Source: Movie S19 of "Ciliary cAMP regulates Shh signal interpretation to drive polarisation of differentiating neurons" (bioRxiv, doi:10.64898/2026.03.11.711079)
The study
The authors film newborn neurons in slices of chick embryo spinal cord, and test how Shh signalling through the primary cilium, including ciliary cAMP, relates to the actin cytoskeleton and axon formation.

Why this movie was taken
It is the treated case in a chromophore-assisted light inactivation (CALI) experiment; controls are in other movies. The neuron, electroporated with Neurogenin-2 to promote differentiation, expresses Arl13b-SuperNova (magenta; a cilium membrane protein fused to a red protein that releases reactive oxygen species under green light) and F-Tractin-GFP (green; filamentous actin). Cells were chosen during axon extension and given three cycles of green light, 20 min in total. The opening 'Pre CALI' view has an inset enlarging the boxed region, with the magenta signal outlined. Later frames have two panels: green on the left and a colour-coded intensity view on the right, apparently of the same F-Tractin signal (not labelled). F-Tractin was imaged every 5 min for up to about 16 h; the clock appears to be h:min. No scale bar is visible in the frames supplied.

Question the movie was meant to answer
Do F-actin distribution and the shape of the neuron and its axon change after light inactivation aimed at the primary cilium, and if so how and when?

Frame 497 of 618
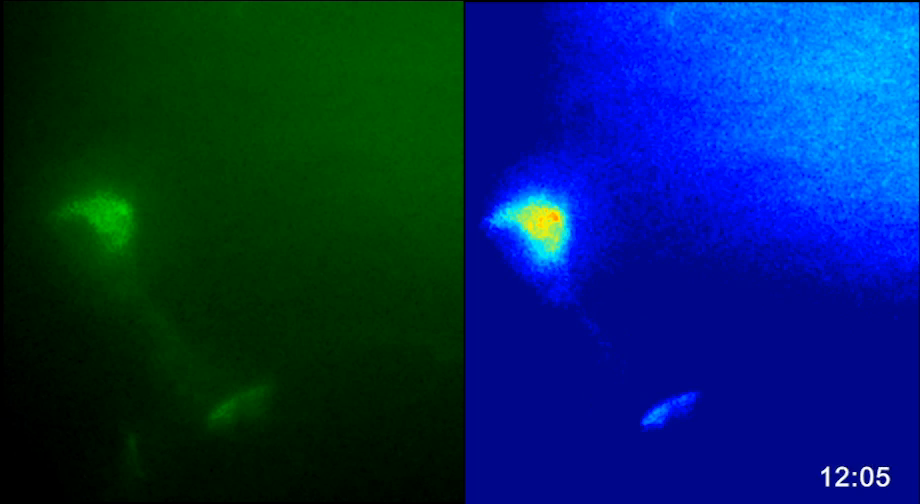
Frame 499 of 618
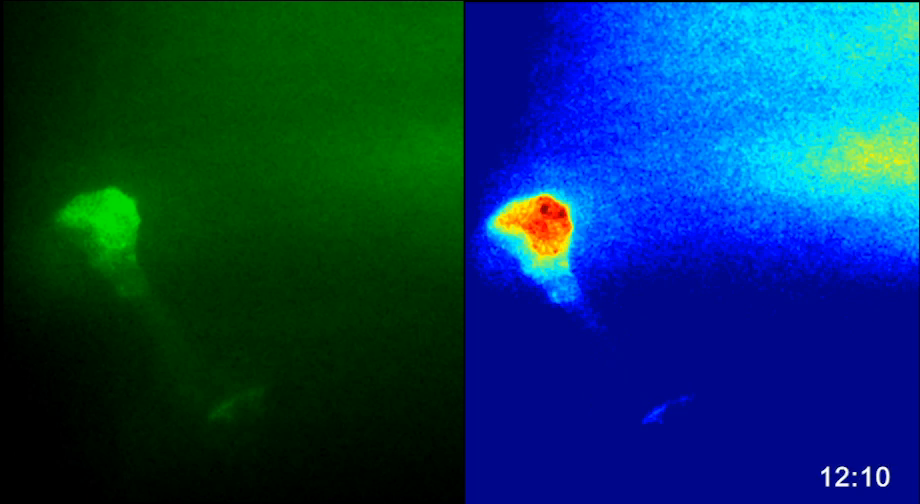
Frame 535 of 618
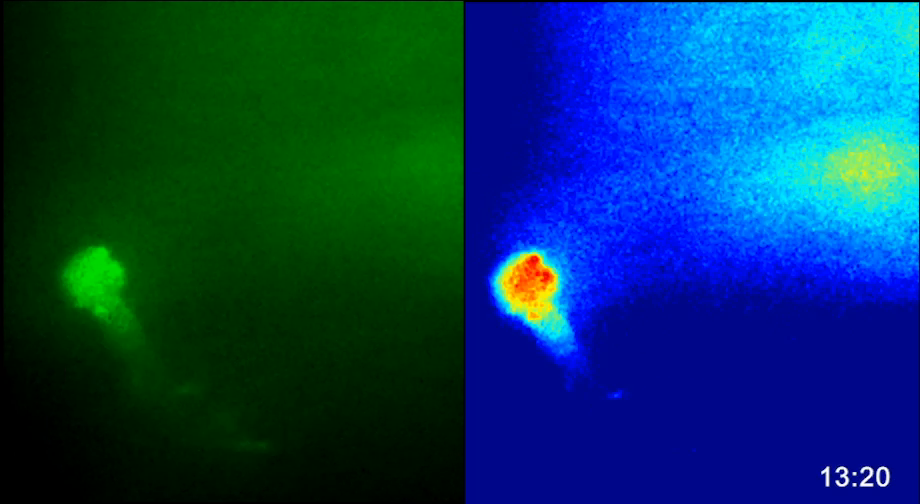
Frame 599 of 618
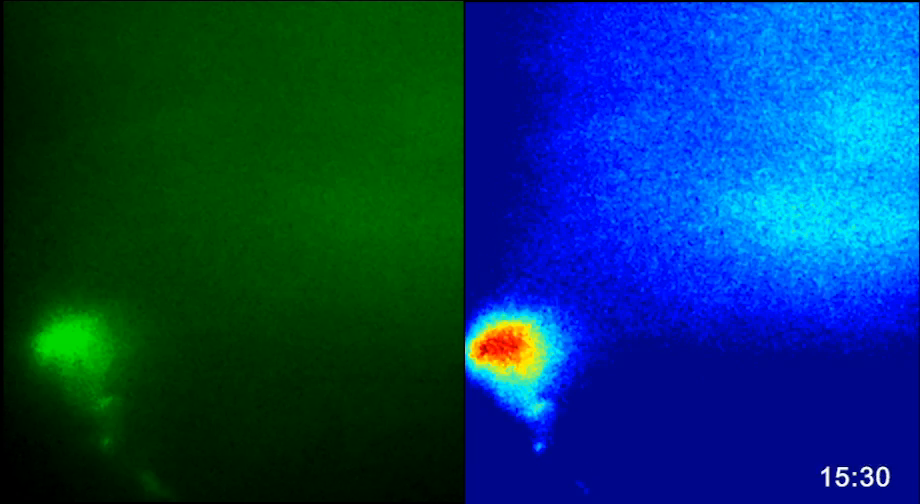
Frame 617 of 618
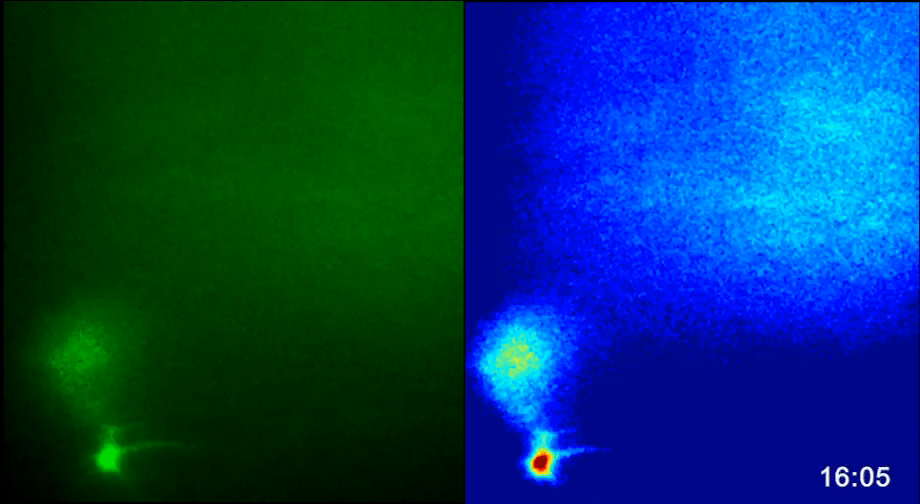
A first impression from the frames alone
The final F-actin bulb begins as a spot on the shaft, with axon still visible beyond it. Seen: a compact spot arises partway along the shaft at about 15:05, outshines the soma from 15:45, and the weaker distal structure closes in on it until the bulb is the last clear feature at 16:05. Known: retraction bulbs are usually described at axon ends and depend on myosin II. Inference: a local contractile focus may form inside the shaft and gather the distal axon, so retraction could be organised from mid-shaft and not from the tip.

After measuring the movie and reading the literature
Actin clump mid-axon becomes the final bulb
In the one collapsing chick neuron filmed after its cilium was inactivated, an actin spot on the axon shaft brightens into the final bulb while axon is still visible beyond it; the cell body nears the spot first and the far end only in the last 15-20 minutes, and long-lived shaft spots also occur in control axons that do not collapse.

What cannot be tested comes first. There is one treated cell, no membrane or myosin marker, and the field cuts off the far end of the axon. Any claim of pulling is inference.

What is seen: the neuron had been collapsing for hours when a compact F-actin spot appeared on its shortened axon. At 15:00 the site is close to background (flux 716); at 15:05 it is 7,106, with axon and another actin focus visible beyond it. It is present in 13 of 13 distinct time points to 16:05, changes little for half an hour, then rises about fivefold between 15:30 and 15:45 and clips the display. It exceeds the soma from 15:45, partly because the soma dims.

The order of movement argues against the spot organising the retraction. From 15:05 to 15:35 the spot-distal gap did not shrink (58 to 59 px), while the soma-spot gap halved (147 to 78). Only from 15:40 to 15:50 did the distal focus come in (54 to 40 px), with no separate focus after that. The distal process touches the field edge from 15:15, and a faint streak survives at 16:00, so complete resorption is not shown.

Persistence is not unusual either. In controls that do not collapse, shaft foci lasting at least an hour make up 8 of 42 tracks in S18 and 1 of 21 in S17, with none in empty tissue. Foci of high contrast were on this axon in its first hours. The cyclopamine movie S21 offers a partial parallel with a membrane marker: a shaft focus lasts from frame 33 to 63 with labelled axon beyond it. But the lowest membrane point stays at y 344-387 px and then is lost abruptly by frame 66, not drawn in steadily. S23 shows no clear case.

The paper reports loss of axonal accumulations over 5-7 h and then collapse. Its 15h35 panels in Fig 4C'' and S4C'' include the spot unmarked and stop before the brightening. The late return of strong axonal actin is therefore not discussed. Retraction of a growth cone onto an actin mass, with merger, is known for travelling actin waves (PMC5741660).

My reading (about 65%): an ordinary shaft accumulation was retained in a shrunken axon and the distal remnant ended there. A contractile organiser is about 10%. A neighbouring process 45 px away at 14:25 and a focal shift are less likely but open. At 16:05 the bulb has long filopodia, so it may be a new growth cone. A membrane marker, larger field and acute myosin II inhibition would decide.

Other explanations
1. Actin-wave-like merger (about 10%): tip drawn back to an actin mass and fused, as in PMC5741660. For: last 15-20 min and growth-cone-like end. Against: the spot does not travel outward before the merger.

2. Mid-shaft contractile organiser, the first reader's idea (about 10%). For: late distal approach coincides with the brightening. Against: collapse began hours earlier; no distal closing for the first 30 min; S21 tip not drawn in gradually; controls carry hour-long foci without retraction.

3. Another cell's process (about 8%). An actin-rich process at lower left is last detected at (131,491) at 14:25, 45 px away, and the 15:05 filament points that way. Against: it was leaving the field, and the spot lies on the axon line in 13 of 13 time points. No membrane marker, so not excluded.

4. Focus or projection (about 7% as main cause). For: soma flux falls 689k to 401k as the bulb rises. Against: background patches are steady (85 to 84, 94 to 91, 55 to 54), normalised edge sharpness is 0.055 and 0.053, and stacks of 40-50 planes were taken.

5. New growth cone or branch rather than a retraction bulb: compatible with the best reading and favoured by the 16:05 filopodia. Late photodamage: not testable in one cell.

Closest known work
Nearest opened: PMC5741660 (passages). In hippocampal neurites the growth cone retracts 15-20 um to an incoming actin wave and merges; blebbistatin progressively abolishes the pull. Same: tip approaches a proximal actin mass and fuses. Different: waves travel from the soma and retraction is transient; here the mass is nearly fixed in a collapsing axon in tissue.
PMC7252506 (opened, passages): same lab; Arl13b-SuperNova CALI gives axon collapse after about 3 h (10/14 cells). The passages read describe no actin probe or shaft bulb.
PMC3705140 (abstract only): modes of growth cone collapse seen with LifeAct.
PMC7563147, PMC7565476 (abstracts only): reviews of axonal actomyosin.
Left as new: only the description, in one cell, that the last actin bulb after ciliary CALI starts proximal to the tip and that strong shaft actin returns at about 15 h. No matching report was found in a search of open titles and abstracts.

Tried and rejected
Splice or repeats: no step at frames 585-617; a step exists at frame 499. Tissue drift: registration gave about 18 px down from 15:05 to 15:30 and about 0 afterwards, but correlations were only 0.67-0.72 and the direct 587-617 estimate disagreed (8 px down, 32 px left); an earlier run hit its search limit. Absolute motion is therefore not claimed, only distances within a frame. S21 soma position failed automatically, so the soma's approach there rests on viewing. A check failed to find the soma at frame 617; a check used. S23 viewed, no clear shaft focus. Withdrawn from my first version: that persistence of the spot is unusual, and that S21 supports convergence of the tip.

